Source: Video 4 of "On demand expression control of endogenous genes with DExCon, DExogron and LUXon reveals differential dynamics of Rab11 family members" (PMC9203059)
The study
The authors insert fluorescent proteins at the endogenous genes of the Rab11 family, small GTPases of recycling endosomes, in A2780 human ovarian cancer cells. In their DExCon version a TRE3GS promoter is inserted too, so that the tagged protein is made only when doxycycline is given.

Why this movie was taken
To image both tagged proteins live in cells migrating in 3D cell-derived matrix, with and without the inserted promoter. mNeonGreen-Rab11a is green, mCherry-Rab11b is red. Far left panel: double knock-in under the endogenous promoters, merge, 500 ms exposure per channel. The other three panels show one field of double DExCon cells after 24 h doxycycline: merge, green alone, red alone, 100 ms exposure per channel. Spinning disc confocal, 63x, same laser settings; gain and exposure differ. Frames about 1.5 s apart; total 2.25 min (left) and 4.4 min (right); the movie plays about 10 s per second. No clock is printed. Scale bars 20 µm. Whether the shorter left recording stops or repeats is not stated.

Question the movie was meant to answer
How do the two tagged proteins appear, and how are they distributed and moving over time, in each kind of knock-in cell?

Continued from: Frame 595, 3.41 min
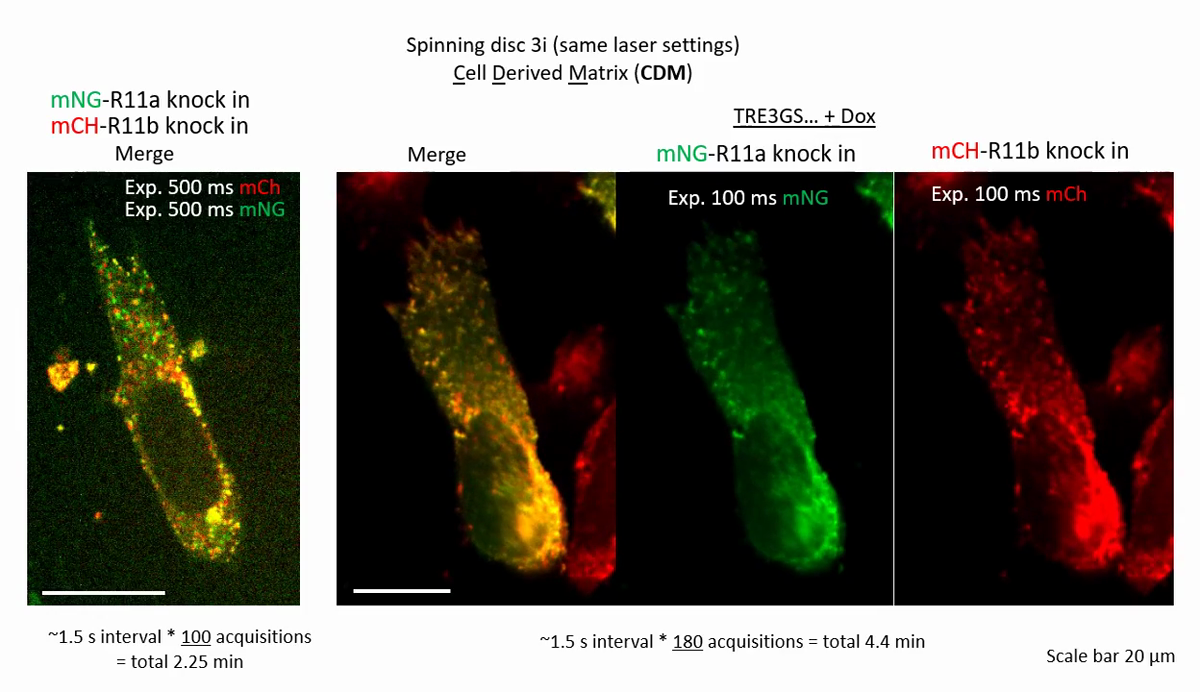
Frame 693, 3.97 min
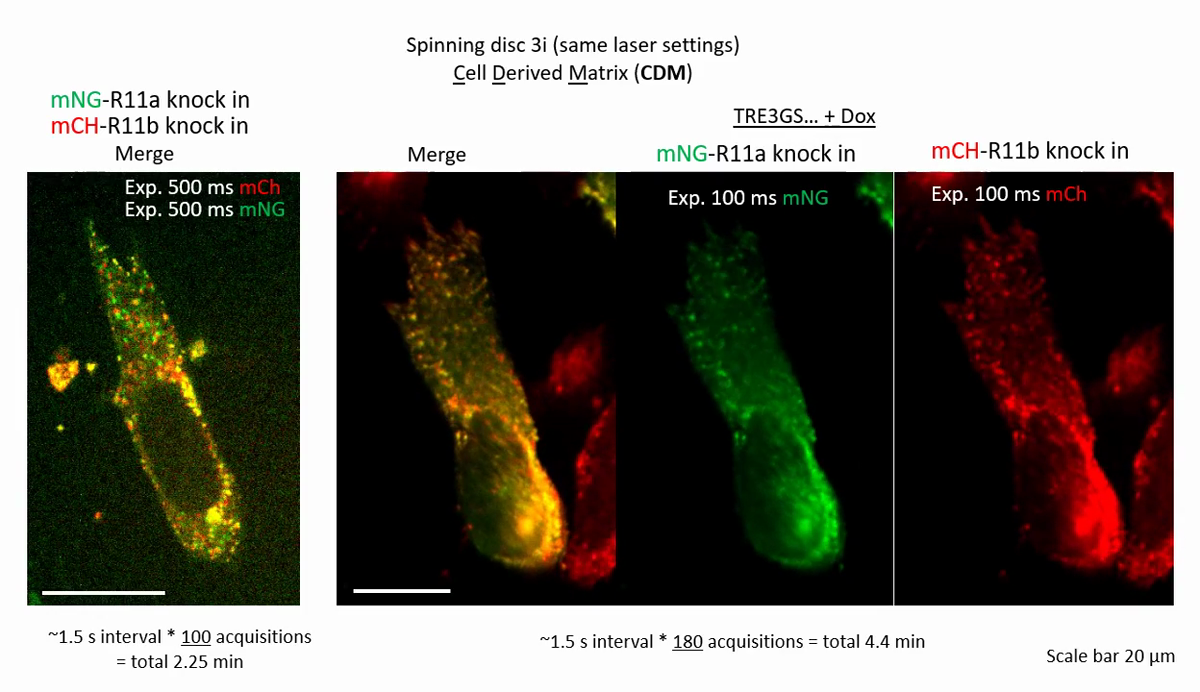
The newer Rab11b cluster at the cell margin outlasts the older one at the nuclear rim in the induced cell. It stays bright through all 34 s, whereas the part along the nuclear front shoulder dims and breaks into spots in the last 10 s or so. Endosomes leaving the rim for the margin could produce this, as could a change of focus; no single body can be followed across. Spots also continue as a beaded arc around the nuclear front toward the opposite flank, with Rab11a fainter along it, but an arc of similar strength lay there more than a minute ago, so this is not a new chain.

On that opposite flank, Rab11a becomes more prominent in the line from the pool to the protrusion, reaching its clearest contrast at the end. More recycling membrane may have joined it, or moved into focus. Within the juxtanuclear pool, Rab11a also ends in a more compact bright focus, perhaps membrane gathering near the centrosome, which is unmarked here. Loss of haze through bleaching exaggerates both.

Farther forward, round puncta partly give way to short oblique streaks near the tip, as earlier, without clear advance. The endogenous-promoter recording remains frozen.

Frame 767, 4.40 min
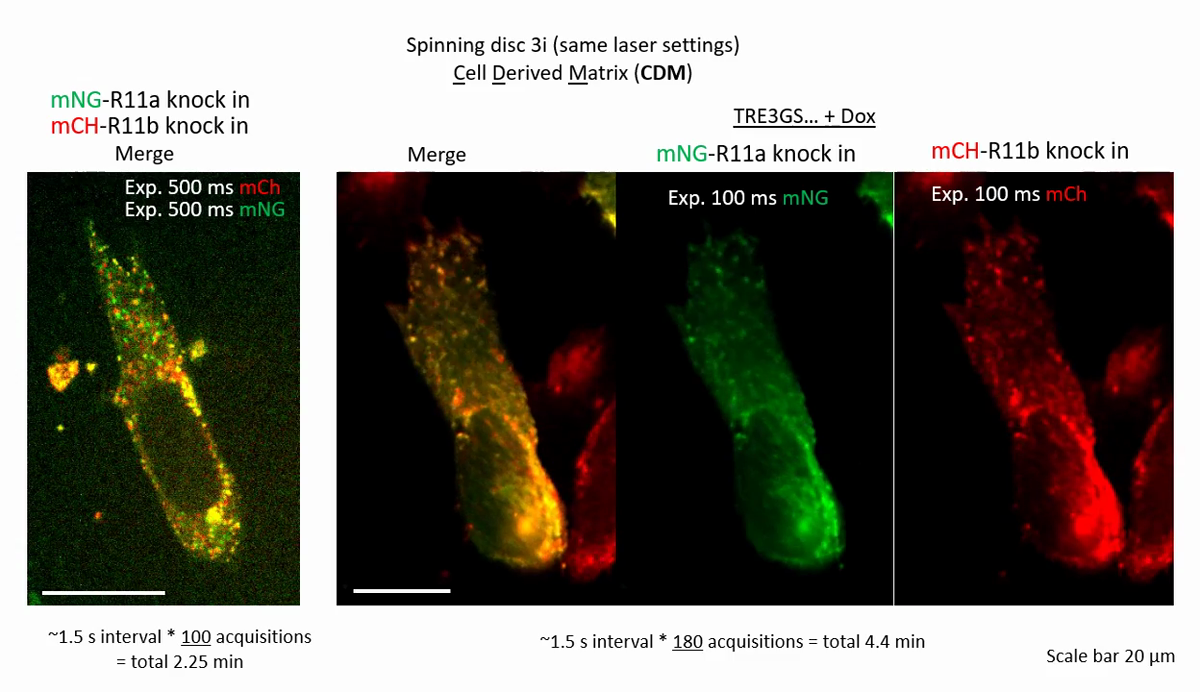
Rab11b endosomes remain gathered at both sites near the nuclear front in the induced cell, and the flank line persists opposite them. The margin cluster is compact about 13 s in and more elongated by the end, while the older body at the front shoulder is again distinct beside it. Rab11a is relatively weak in both. By now the cell has lost over a quarter of its Rab11a signal and only about a tenth to a fifth of its Rab11b signal, so part of this is bleaching, and partial sorting or unequal expression are harder to judge. The long life of the front site supports a favoured tethering or pausing place, though nothing here marks a tether.

Rab11a marks clearer curved strands over the nucleus by the end, probably recycling tubules coming into focus or extending. In the protrusion, streaks near the tip give way to rounder puncta carrying both Rabs, again without clear advance. Over the whole recording, a lasting juxtanuclear store and its links therefore coexist with carriers that mostly turn over in seconds, though a few hold still for minutes. The endogenous-promoter recording remains frozen, but its earlier frames showed the same basic organisation, so induction appears to preserve it.

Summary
Rab11a and Rab11b mark a recycling system in which lasting compartments near the nucleus coexist with small carriers that mostly rearrange in seconds. These probably move on microtubules and actin, neither of which is labelled.

In the endogenous-promoter cell, a cluster behind the nucleus stays put. The forward compartment persists as a band on the nuclear flank plus large bodies at the base of the extension. It extends a tail of about 5 µm near 0.9 min, its band thins until about 1.8 and regrows by 2.29. The foremost Rab11 puncta in one front prong move about 1.3 µm toward its tip between 0.3 and 1.0 min. The recording is frozen from about 2.45 min, so later stillness is uninformative.

In the induced cell, the juxtanuclear pool persists to 4.40 min, with curved strands repeatedly visible over the nucleus. Protrusion carriers alternate between puncta and short streaks, but a spot at the protrusion's edge stays put for about two minutes. A line along the nuclear flank is present from the first seconds. A Rab11b-rich body sits at the opposite front shoulder throughout and is joined by a second cluster at the cell margin from about 3.1 min. This cell does not clearly advance, so traffic outpaces its migration. Focus changes could contribute to several of these rearrangements.

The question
The movie answers this partly. Distribution is clear: at 0.00, 1.72 and 4.40 min, both proteins occupy perinuclear compartments and puncta through the protrusion, and they largely share the bigger structures. The induced cell is readily imaged at one-fifth the exposure, consistent with higher expression, but differing gain prevents a fold estimate. It also shows more haze and a more dominant pool.

Rapid turnover is visible in both cells (left before 2.45 min), but crowding and 1.5 s sampling prevent measuring most carriers' speed or direction. In the endogenous-promoter cell, much of the apparent single labelling is motion: the two Rabs match better within one acquisition (correlation 0.70) than either matches itself 1.5 s later (0.56), and the match is lopsided as if Rab11a was exposed first. Unequal bleaching limits late comparison of the two Rabs in the induced cell. One cell per condition cannot show that induction leaves trafficking unchanged.

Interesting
1. Rab11b-rich endosomes occupy one front shoulder of the induced cell's nucleus for the whole recording, and a second cluster appears about 4 µm away at the margin. This may be a tethering site with partial Rab sorting. Another recording from the study, of a flat induced cell, also shows round bodies rich in Rab11b with little Rab11a. Some could be lysosomes, where mCherry resists proteases and acid (PMC10085801). Persistence: sure; sorting: unsure. Test with swapped tags, a lysosome dye, and microtubule and centrosome markers.

2. Rab11 puncta move up one prong of the endogenous-promoter cell, at about 2 to 3 µm/min at their fastest. In A2780 cells, pulling endosomes of the related Rab25 to the edge drives protrusion (PMC12227070), so delivery might lead growth here, or simply follow it. The movement is clear; whether the prong grew is not. Test with membrane and actin markers, asking which moves first.

3. Three neighbours in the induced field carry Rab11b with no detectable Rab11a, though another carries both. Silencing or incomplete editing at one gene could explain this, or different protein turnover. A companion movie of induced cells shows a similar mosaic, even in a line labelled as carrying both tags on Rab11b, which favours variable expression between loci or alleles. The difference is clear, its cause unknown. Test by sorting, genotyping and re-inducing clones.

